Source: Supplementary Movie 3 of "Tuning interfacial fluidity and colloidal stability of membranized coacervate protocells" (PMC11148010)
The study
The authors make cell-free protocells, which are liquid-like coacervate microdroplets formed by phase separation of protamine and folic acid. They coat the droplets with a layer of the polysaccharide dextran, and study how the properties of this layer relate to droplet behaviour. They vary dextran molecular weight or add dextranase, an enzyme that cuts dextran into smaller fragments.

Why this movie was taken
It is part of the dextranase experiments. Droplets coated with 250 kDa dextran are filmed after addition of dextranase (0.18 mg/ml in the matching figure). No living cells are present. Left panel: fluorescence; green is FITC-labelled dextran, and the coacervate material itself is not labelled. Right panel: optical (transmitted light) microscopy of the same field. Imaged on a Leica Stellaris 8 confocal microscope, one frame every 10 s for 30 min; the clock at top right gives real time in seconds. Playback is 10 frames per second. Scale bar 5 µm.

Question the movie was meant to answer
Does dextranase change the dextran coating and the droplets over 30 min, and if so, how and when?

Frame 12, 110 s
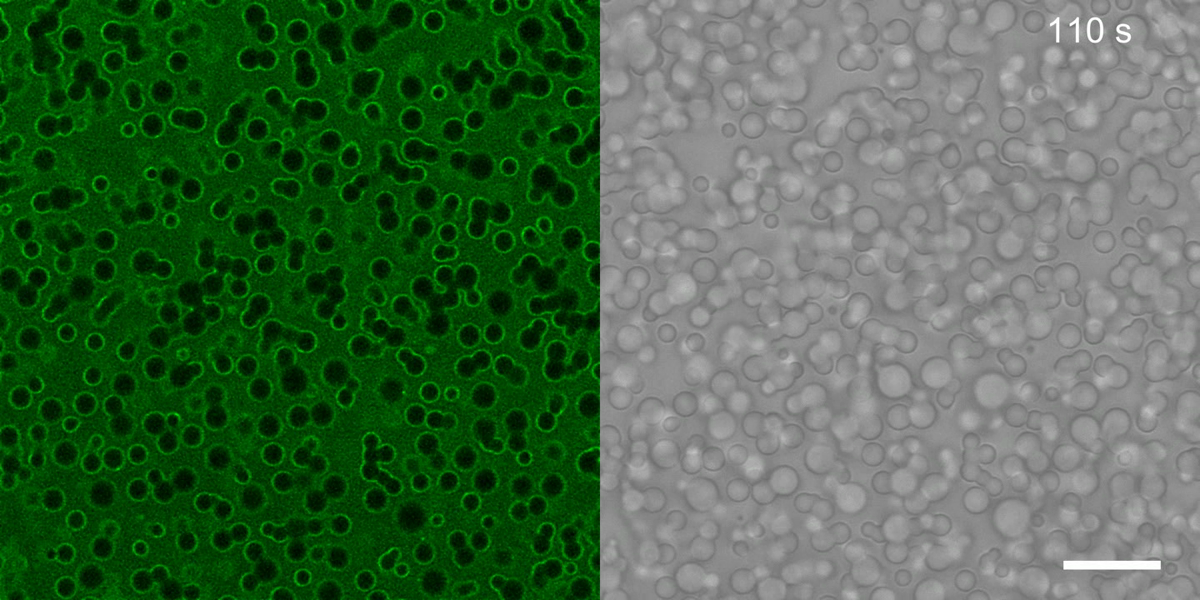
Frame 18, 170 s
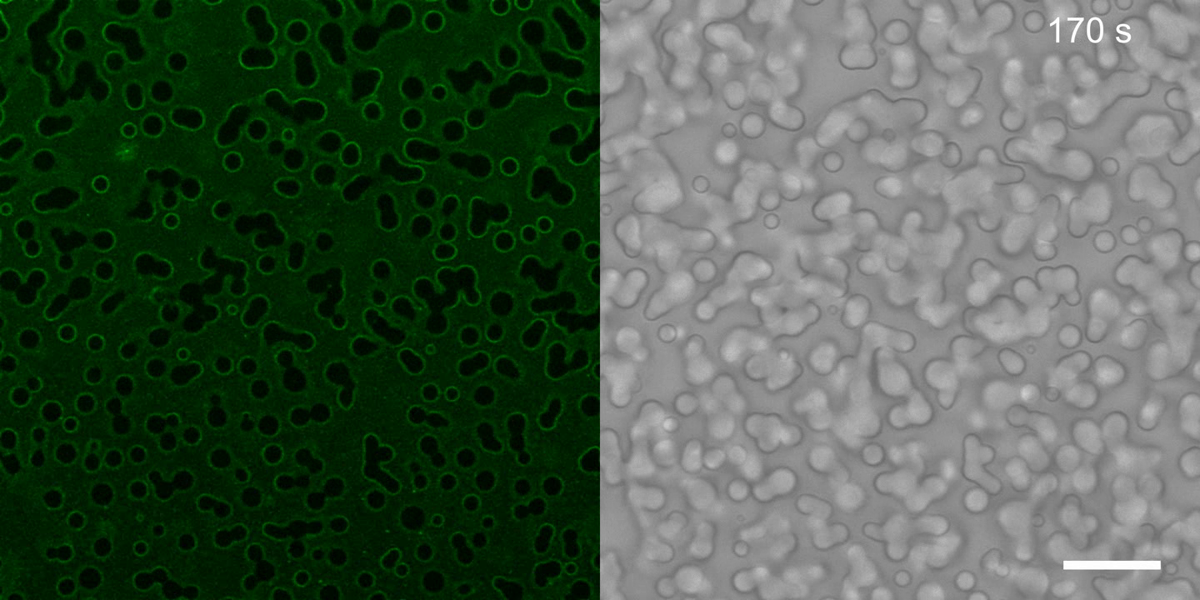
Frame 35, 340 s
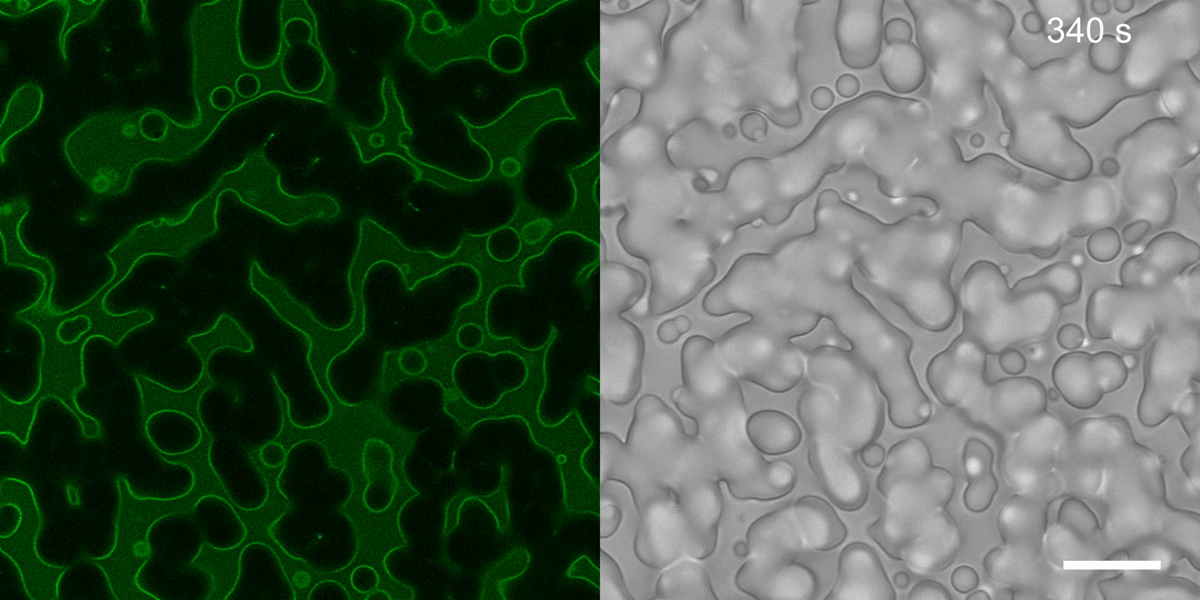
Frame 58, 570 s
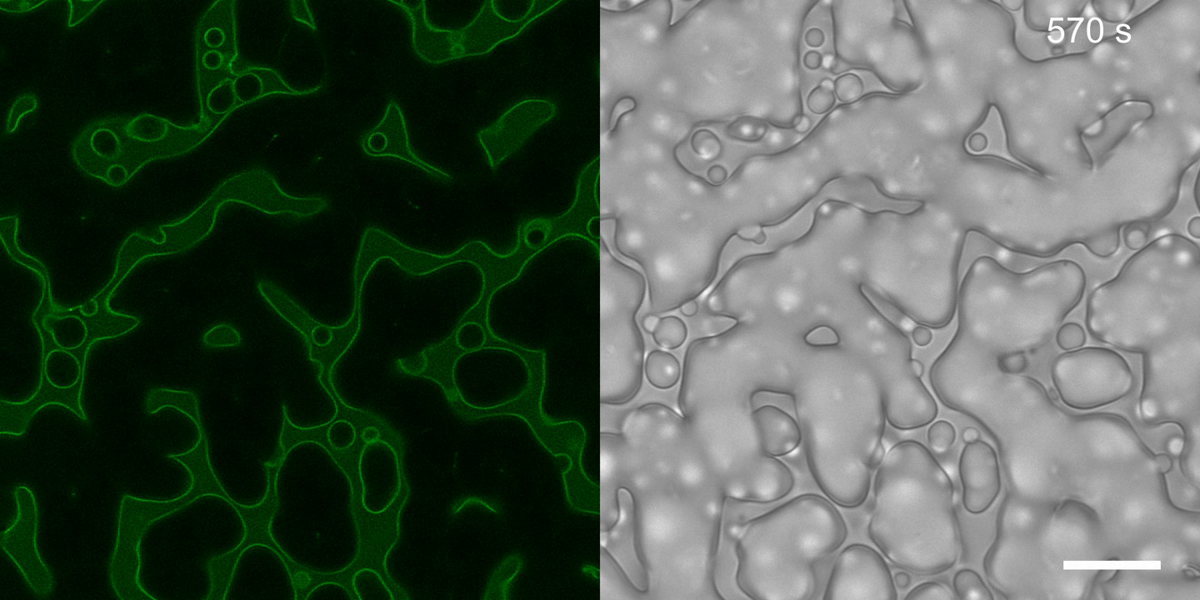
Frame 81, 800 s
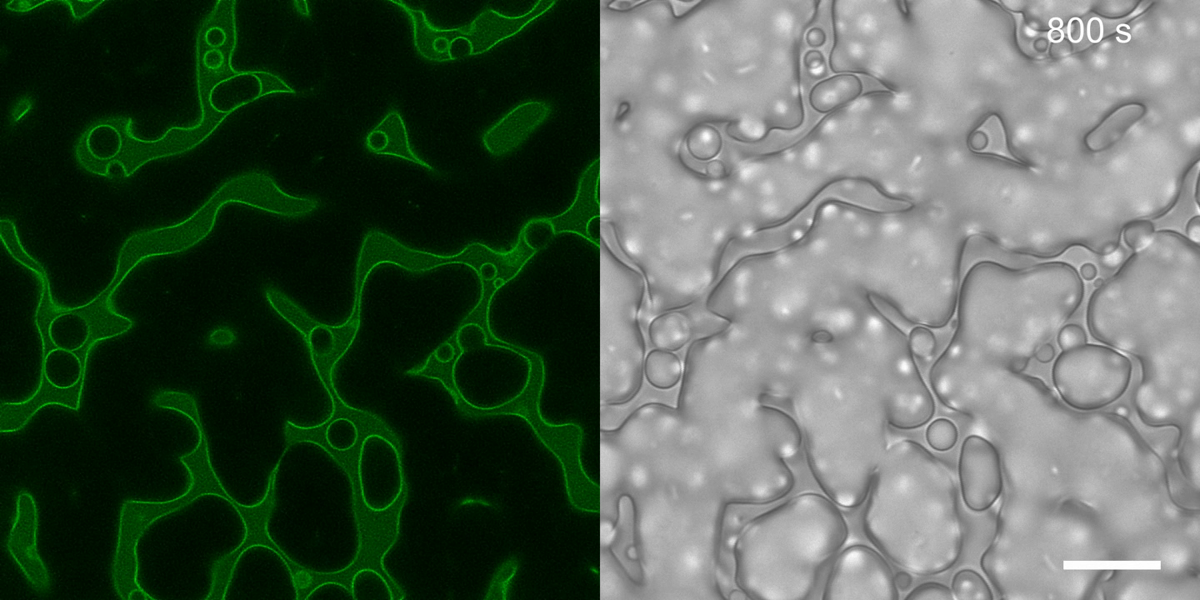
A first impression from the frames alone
Droplets lose stability while dextran stays at the interface, and rim contrast recovers during coarsening. Frames: doublets appear by 90-110 s, yet merged bodies stay outlined by dextran. The notes measured a rim-to-fluid ratio of about 1.7 at 170 s, 2.2 at 230-310 s, then about 1.8 until about 1430 s. Loss of protection is therefore not simple loss of coat. Established: dextranase cuts the backbone without needing to remove every bound segment. Inference: shortened chains still bind but repel poorly, and rapid loss of interface briefly concentrates them before the surplus leaves. If so, fusion itself could rebuild a denser coat and limit further fusion. Focus and display scaling weaken the ratio evidence.

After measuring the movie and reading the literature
Coated droplets merge while coat remains visible
After a dextran-cutting enzyme is added, dextran-coated droplets merge within about two minutes while still outlined by dextran; the outline then briefly brightens against the fluid, but in this one movie droplets that did not merge brightened at least as much as those that did.

What cannot be tested comes first: the movie has no fixed gain, z-stack, chain-size or inactivated-enzyme data. Dextran per interface and chain cutting are therefore untested, and this is one movie.

The droplets are coacervates kept apart by 250 kDa FITC-dextran. The question is whether they merge before the coat goes, and whether merging packs the remaining coat more tightly.

The first part is seen. Doublets appear by 70-110 s and merged bodies stay outlined. Black-corrected rim contrast runs from 1.5 at 70-110 s to 2.15 at 230-240 s, about 1.7 from 400 to 1400 s, then about 1.2. The reader's numbers are about right, although the 170 s starting frame is an outlier in a gradual rise.

Retained rims do not mean little coat was lost. In frame 1 the gaps are almost as dark as droplet interiors (30 against 25, rims 77); by 70 s the fluid is bright (59 against 38, rims 80). Release thus accompanies or precedes visible merging. The focal plane changes, so its size is uncertain.

The rebound is not specific to merging. Paired from 110 to 230 s, 19 of 19 unmerged droplets gained (+0.66), as did 37 of 38 merged bodies (+0.43). Merged minus unmerged is -0.37 to -0.10 with global fluid as reference, but -0.43 to +0.03 with local fluid, so "no more than" is safe and "less than" is not. In-plane interface was about flat while contrast rose and fell while contrast fell. Coarsening without enzyme leaves fainter rims on large drops, partly an optical size effect.

My reading is a field-wide change: fluid falling relative to rims, plus geometry and focus, which can shift contrast substantially in simulation. Evidence against it: from 130 to 230 s fluid level was equal yet absolute rim excess rose in both groups, rim width hardly changed, and a narrow local fluid band gave a much smaller rise (1.48 to 1.62) with a dip. The surviving bystanders also started brighter. Real redistribution of dextran to all interfaces therefore remains possible. Nothing suggests that the bump protects: coacervate area nearly doubles from 230 to 390 s.

The source paper shows rimmed merged bodies at 4 min and plots thickness falling slowly, while its text attributes fusion to thinning. Limited coalescence by surface concentration is known in particle emulsions (PMC6005886); the test here goes against it. What is left as new is an unexplained, transient contrast bump. Interest is low.

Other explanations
1) Lost interface concentrates dextran on the fused bodies (reader). For: 37 of 38 fused bodies gain contrast. Against: 19 of 19 bystanders gain as much or more; timing opposite to in-plane interface loss; larger bodies have weaker rims (r -0.62 to -0.69, frames 26-30); Movie 1 rims fall during coarsening (all droplets 129 to 38; size class 18-26 px 119, 127, 107, 84, 101, 91, 52). Caveat: a size trend also exists without fusion in Movie 2, so part is optical. As main cause, 0.07.
2) Field-wide enrichment: surplus or cut chains spread through the fluid to every interface, or bind more tightly. For: bystanders rise; absolute excess rises at equal fluid level in frames 14-24. Against: surplus alone would raise fluid too, so under a simple linear partition the ratio would not rise; gain unknown; optics not excluded. About 0.2.
3) Fluid signal falls through dilution into the bulk or loss of out-of-focus haze. For: frames 12-19 numbers and fading out-of-focus droplets. Against: frames 14-24 numbers. Part of favoured reading.
4) Display gain alone. Against: black-corrected within-frame ratios keep the smooth bump. About 0.05.
5) Fusion without cutting (added solution or handling). Against: paper's 0 mg/ml dextranase control stays unfused. Whether it received matching solution or inactivated enzyme is not stated in what I read. About 0.1.
6) Fusion rebuilds a protective coat. Against: coacervate area fraction in plane goes 0.32 to 0.62 in frames 24-40, through and after the peak. Later arrest coincides with a settled, space-filling network.

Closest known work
Nearest: PMC11148010 (source, opened). Same system; retained rims at 4 min and slow thickness decline already plotted. Left as new: only the transient field-wide contrast bump and its presence in bystanders, cause untested.
PMC6005886 (opened): limited coalescence in Pickering emulsions; partly destabilised drops merge until particle density on the shrinking interface stops them. Same idea as the reader's, different system; the test here goes against it.
PMC12147158 (opened): surface-active proteins prevent coacervate fusion; no enzyme cutting or fusion-driven enrichment in the passages read.
PMC9097475 (opened): nanoparticle-caged coacervates unlocked by ligand cleavage; cage disassembly rather than a retained coat during fusion, in the passages read.
PMC12606559 (opened): dextranase in coacervates; mentions dextranase tuning of membranized droplets, itself without such a coat.
PMC11344779 (not opened, search result): polyphenol-stabilised coacervates with enzyme-triggered release.

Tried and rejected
Absolute rim brightness: detector/display level varies. Raw rim/fluid ratio: replaced by black-corrected ratio (raw agrees in direction: 19 of 19 and 37 of 38). Edge slope as focus measure: scales with rim height. Fluid noise texture as deconvolution marker: neighbour correlation 0.70-0.82, no clear switch. Threshold profiles before frame 8: rims touch; replaced by basin cores. First unpaired bystander/merged comparison: replaced by paired test. Microgel Movie 4 has no droplet-free plateau fluid, so only loss of the rim maximum was used: 216 against 184-190 outside in frame 1, none by frame 8.

